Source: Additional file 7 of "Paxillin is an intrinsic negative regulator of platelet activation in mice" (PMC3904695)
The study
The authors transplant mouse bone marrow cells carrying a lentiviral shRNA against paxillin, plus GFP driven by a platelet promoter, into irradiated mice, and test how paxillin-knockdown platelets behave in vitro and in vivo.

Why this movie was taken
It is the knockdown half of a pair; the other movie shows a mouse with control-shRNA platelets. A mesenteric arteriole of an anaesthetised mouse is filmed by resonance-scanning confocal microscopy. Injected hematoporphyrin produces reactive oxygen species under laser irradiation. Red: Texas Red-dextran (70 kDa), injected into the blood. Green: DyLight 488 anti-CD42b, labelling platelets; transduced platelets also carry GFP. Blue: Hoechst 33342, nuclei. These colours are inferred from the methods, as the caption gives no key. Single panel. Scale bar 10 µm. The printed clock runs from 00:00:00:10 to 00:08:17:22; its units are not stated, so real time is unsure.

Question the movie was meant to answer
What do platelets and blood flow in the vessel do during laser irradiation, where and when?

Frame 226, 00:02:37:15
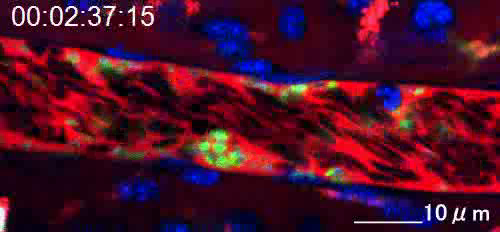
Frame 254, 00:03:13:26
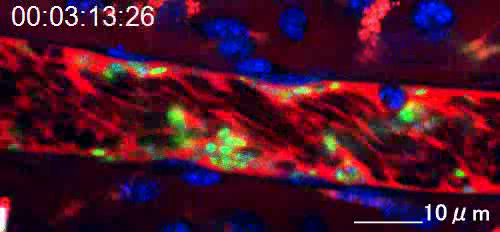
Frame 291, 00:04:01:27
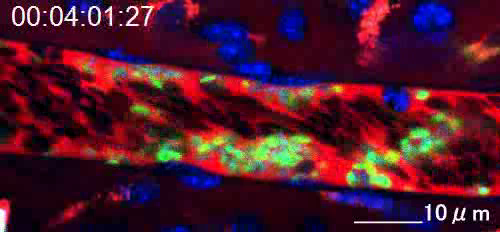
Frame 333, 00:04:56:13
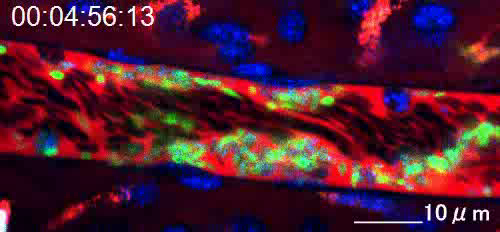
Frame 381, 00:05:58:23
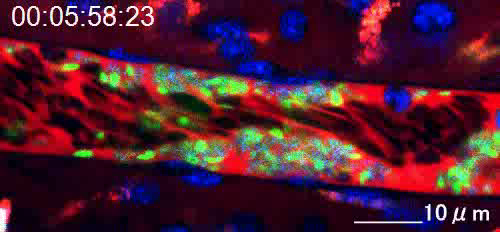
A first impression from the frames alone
Thrombus separates into an old, Hoechst-mottled, CD42b/GFP-dim interior and a bright new rim. Seen: in late frames (about 411-488) the dome body is a speckled mix with Hoechst-channel signal and weak CD42b/GFP, while recent arrivals on its crest and in the bridge are uniformly bright in CD42b/GFP. Platelets lack nuclei. Established: oxidative stress and activation can shed GPIbα through ADAM17, and permeabilised cells lose cytosolic GFP. Inference: the interior may hold receptor-shed or membrane-compromised platelets, take up Hoechst, or contain extracellular DNA. Mean brightness over all platelet area stayed level in my notes, so the claim is about spatial pattern and age, not a global loss.

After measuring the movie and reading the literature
Oldest part of one clot turns bluer
In one light-induced clot in a living mouse vessel, the oldest platelets gained signal in the blue (DNA-dye) channel, mostly early on, but the control movie did not clearly repeat this and the cause is untested.

The first reader saw a clot split into an old, blue-mottled, green-dim interior and a bright green rim. What cannot be settled comes first. There is no control without Hoechst, GFP and the CD42b antibody share the green channel, and the control movie does not clearly repeat the effect: only 33 of 62 tracked patches gain blue forward and 24 of 41 backward. Its clot is small, so this is a weak test.

Within the knockdown clot, the blue half of the observation is real. An age map that moves with the platelets shows blue rising from 46 in new arrivals to 109 in the oldest at frame 487, and the rise remains at equal depth and equal green. Between frames 239 and 336, 14 of 14 patches gain blue when followed forward and 22 of 23 when followed backward, so the choice of survivors does not create it. Afterwards it weakens: 35 of 55, then 35 of 57. Nuclei do not rise together, and the fine speckle partly repeats between frames.

The green half is local and uncertain. Late in the movie the dome is bright at its crest and dim at its base, with bright platelets landing on the crest. Across the mounds green does not fall with age, and a loss of 20-30% would have shown. Yet 8 of 8 older tracked cohorts end somewhat dimmer, and 80 of 126 patches lose green forward but 83 of 158 backward. A small loss from bleaching is as good a reading as receptor shedding.

The simplest reading is that platelets held in the laser field slowly accumulate Hoechst, but this is inference. Compaction may contribute, since red dextran falls in the same early patches. Some circulating platelets are blue before any clot forms, so blue does not by itself show death or extracellular DNA. About 70% of platelets are GFP-positive in these mice, which makes a bright-dim mosaic expected.

The paper prints the pattern in Fig. 6A without comment. Its thrombus overlay marks mainly bright platelets and misses much of the dome body, so a green threshold may under-count old clot; whether that changes the published comparison is unknown. The nearest opened paper reports ROS-linked CD42b shedding in vitro, which these pixels do not establish. A no-Hoechst control, a far-red platelet marker and more vessels would decide it. Interest is modest.

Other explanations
1. Compaction with bleaching: packing raises blue per pixel while bleaching offsets the green rise. For: red falls with blue gain in early patches; many patches lose green (control 41 of 62 and 30 of 41). Against: in the later age-and-depth table, older areas hold more red, not less (87 to 117). 30%.
2. CD42b shedding or GFP leak. For: dim dome base; 8 of 8 older cohorts slightly dimmer; ROS-dependent shedding exists in vitro over 3 h (PMC4463691). Against: no fall with age across the mounds, although 20-30% would be seen; tracking direction changes the answer. Bleaching fits as well. 10-15%.
3. Photobleaching. Fits green loss in both movies; tissue autofluorescence is stable, a weak reference. Does not explain blue gain alone. 35% for the green part.
4. Two platelet classes: intravital mice have about 70% GFP-positive platelets. Explains a bright/dim mosaic, not blue gain in tracked patches. 40% as contributor to green contrast.
5. Extracellular or leukocyte DNA. Hoechst-positive leukocytes are near. Against: fine blue texture correlates with platelet green (r 0.31-0.44). 10%.
6. Blue autofluorescence or photoproduct; no no-Hoechst control. 15%.

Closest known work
Nearest opened: PMC3904695 (source; passages and Fig. 6): prints the same pattern without describing it. PMC4463691 (opened passages): ROS-dependent GPIb-alpha shedding in doxorubicin-treated platelets over 3 h in vitro; same proposed mechanism, but no thrombus and no Hoechst.
Left as new: only a blue-channel gain in resident platelets of one clot, cause unknown.
Abstract only, not opened: PMC1977212 (injected Hoechst leaves mouse blood with a 110 s half-life but stays bound in cells); PMC6392149 (light converts Hoechst from blue to green, the opposite direction); PMC13004377 (modelled thrombus core and shell); PMC5459805 (synchronised membrane ballooning in platelet aggregates).
The searches returned no report of blue gain in thrombus platelets; this covers only open papers' titles and abstracts.

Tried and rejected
- My first draft claimed that control repeats the effect; patch tracking does not support that, so it is withdrawn. It also understated green loss in tracked cohorts (8 of 8), now reported.
- Depth profile alone: edges are blurred, so the interior looks brighter.
- Fixed-pixel residence: contaminated by blue wall nuclei; replaced by flow-carried age with wall masking.
- Negative green-blue link in free platelets (rho -0.52) was a selection effect; choosing by green alone gave -0.03 to 0.32.
- A check returned no output; rerun as checks.

